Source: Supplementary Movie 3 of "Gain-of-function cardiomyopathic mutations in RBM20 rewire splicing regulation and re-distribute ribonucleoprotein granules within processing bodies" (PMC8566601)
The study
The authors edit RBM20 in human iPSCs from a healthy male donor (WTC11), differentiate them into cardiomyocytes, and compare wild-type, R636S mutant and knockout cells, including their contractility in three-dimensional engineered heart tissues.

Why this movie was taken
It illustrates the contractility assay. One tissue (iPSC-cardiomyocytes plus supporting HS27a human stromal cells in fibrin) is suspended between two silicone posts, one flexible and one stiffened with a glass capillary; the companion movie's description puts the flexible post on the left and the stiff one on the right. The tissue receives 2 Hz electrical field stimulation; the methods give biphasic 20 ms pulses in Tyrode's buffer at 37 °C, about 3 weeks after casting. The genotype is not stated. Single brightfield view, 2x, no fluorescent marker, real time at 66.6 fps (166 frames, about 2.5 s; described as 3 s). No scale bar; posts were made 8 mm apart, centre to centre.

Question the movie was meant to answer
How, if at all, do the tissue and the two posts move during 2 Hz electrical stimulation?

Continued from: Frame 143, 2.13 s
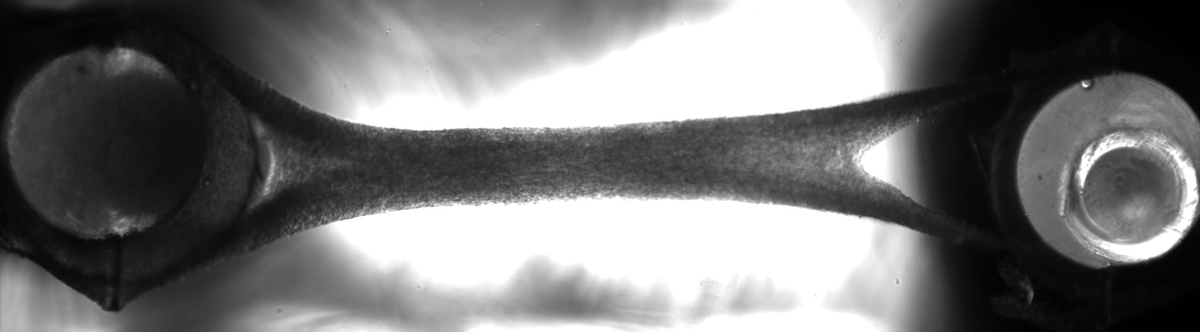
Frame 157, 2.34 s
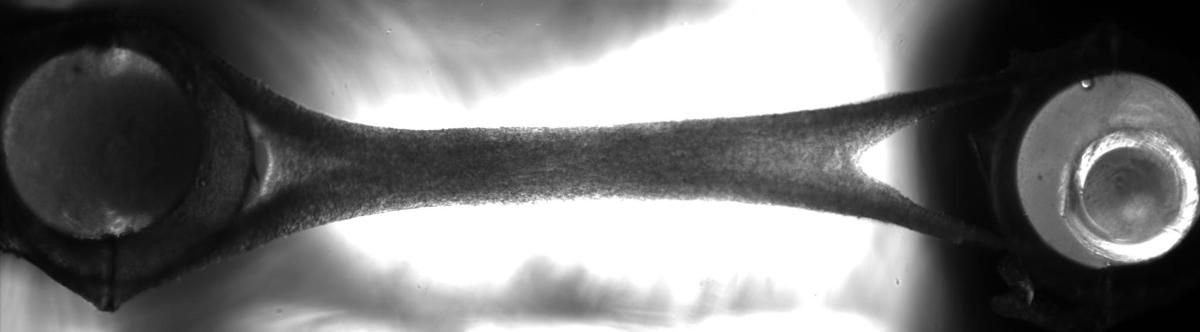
The muscle completes the pull of its fifth twitch, peaks and relaxes most of the way, repeating the earlier beats. The flexible post and its loop move about another 25 µm toward the tissue, to about 78 µm from rest, and turn around at 2.20 s. They then recoil steadily, giving back nearly 60 µm by 2.34 s, so about a quarter of the shortening remains. The fork reaches about 22 µm toward the stiffened post and is back at rest by about 2.33 s; the stiffened post stays essentially still.

The fifth peak falls 0.5 s after the fourth and is of the same size within about 1%. Five beats without visible alternation or drift suggest that calcium release, reuptake and cross-bridge cycling have settled into a steady state at this rate, though none is measured directly. With one post held rigid, the flexible post reports the summed shortening of the whole tissue, but not how it is shared: the arms at the rigid end lengthen first in every beat. Converting post motion to force would need its bending stiffness. A single tissue of unstated genotype cannot show what RBM20 contributes.

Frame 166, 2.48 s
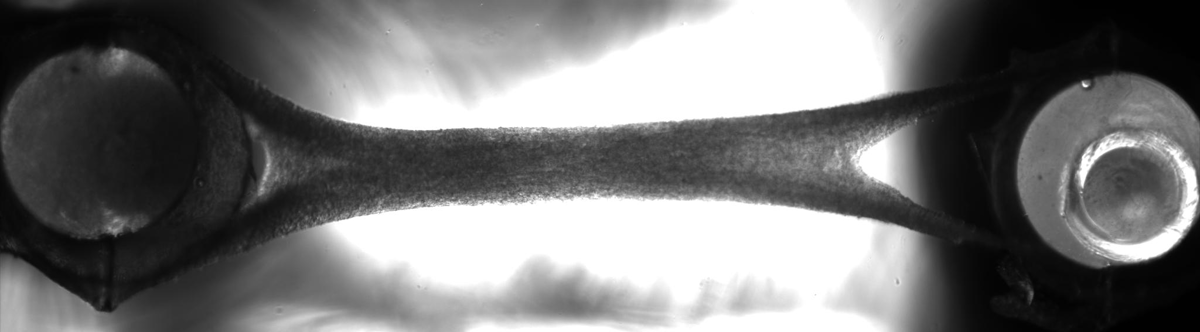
The muscle finishes its fifth relaxation and comes to rest as the recording ends. The flexible post and its tissue loop give back very roughly the last 20 µm, mostly by about 2.43 s, then only creep, ending close to their earlier rest position. The fork was already back in place and stays there, as does the stiffened post. Cytosolic calcium has probably fallen low enough that few cross-bridges remain attached, leaving passive tension from matrix, titin and stromal cells to balance the post. A sixth pull would be due near 2.57 s, after the movie ends.

Over the whole run, the tissue makes five nearly identical twitches 0.5 s apart, each bending the flexible post by about 78 µm, or 1% of the span, and relaxing nearly fully. The tissue shortens along its length, drawing the fork about 22 µm toward a stiffened post that hardly yields. That is consistent with one-to-one capture at 2 Hz, without visible alternation or rising resting tension. Slow drift, calcium handling and any effect of RBM20 genotype would need longer recordings, calcium measurements and comparison tissues.

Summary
Human iPSC-cardiomyocytes and stromal cells have compacted fibrin into a muscle strip looped around a flexible and a stiffened post. When the cardiomyocytes contract together, the strip shortens and bends the flexible post, whose elastic recoil probably helps re-lengthen the muscle as active force falls.

The muscle rests at 0.00 s, then twitches five times. Pulls begin near 0.07, 0.57, 1.07, 1.57 and 2.07 s and peak near 0.20, 0.70, 1.20, 1.70 and 2.20 s. Each draws the flexible post about 78 µm toward the tissue, about 1% of the span, equal from beat to beat within about 1%. Shortening takes roughly 0.13 s and relaxation about 0.23 s, leaving a little over 0.1 s of near rest. The muscle is near rest again at 2.48 s.

Known cardiac physiology explains this cycle: calcium release recruits cross-bridges, then SERCA and sodium-calcium exchange remove calcium. Similar beats suggest steady calcium cycling, which was not measured.

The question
The tissue shortens rhythmically toward the stiffened post, every 0.5 s, carrying the flexible post and its tissue loop inward and then letting them return. Shortening runs along the whole tissue: the middle of the strip moves about 40 µm and the fork near the stiffened post about 22 µm, both toward that post, which itself yields by only about 1 µm. The movie answers the motion question clearly: the flexible post is at rest at 0.00 and 2.48 s, displaced but recoiling at 0.35, 1.29 and 1.79 s, and at its peak around 0.20 s and at the same phase of later beats. It only partly shows that stimulation causes this. Five beats fit one-to-one 2 Hz capture, and the companion movie's spontaneously beating tissue is slower, but pulses are not visible and this tissue has no unpaced control. Force and genotype effects are not shown.

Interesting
1. Near rest lasts only a little over 0.1 s per cycle. The muscle may have little diastolic reserve, so faster pacing could raise resting tension or cause alternating beats. The short rest is fairly certain; the limit is a guess. Test by stepping the pacing rate while imaging calcium and post position.

2. The fork at the stiffened post returns to rest about 0.1 s before the flexible post does, in all five beats. The thin arms there may relax sooner, or may be weaker and be re-stretched by the rest of the strip. The timing is fairly certain; the cause is a guess. The open fork itself may be peculiar to this tissue, since the companion tissue is filled in beside both posts. Test by mapping calcium and local strain along the strip, and by swapping the stiffened end across replicates.

3. Each pull and recoil is smooth, without a second pull, and motion starts along the strip within about 15 ms, suggesting near-synchronous activation. Confidence is moderate, because tissue is mechanically linked and field pulses can excite many cells directly. Test by point-pacing one end with voltage or calcium mapping, with and without gap-junction block.

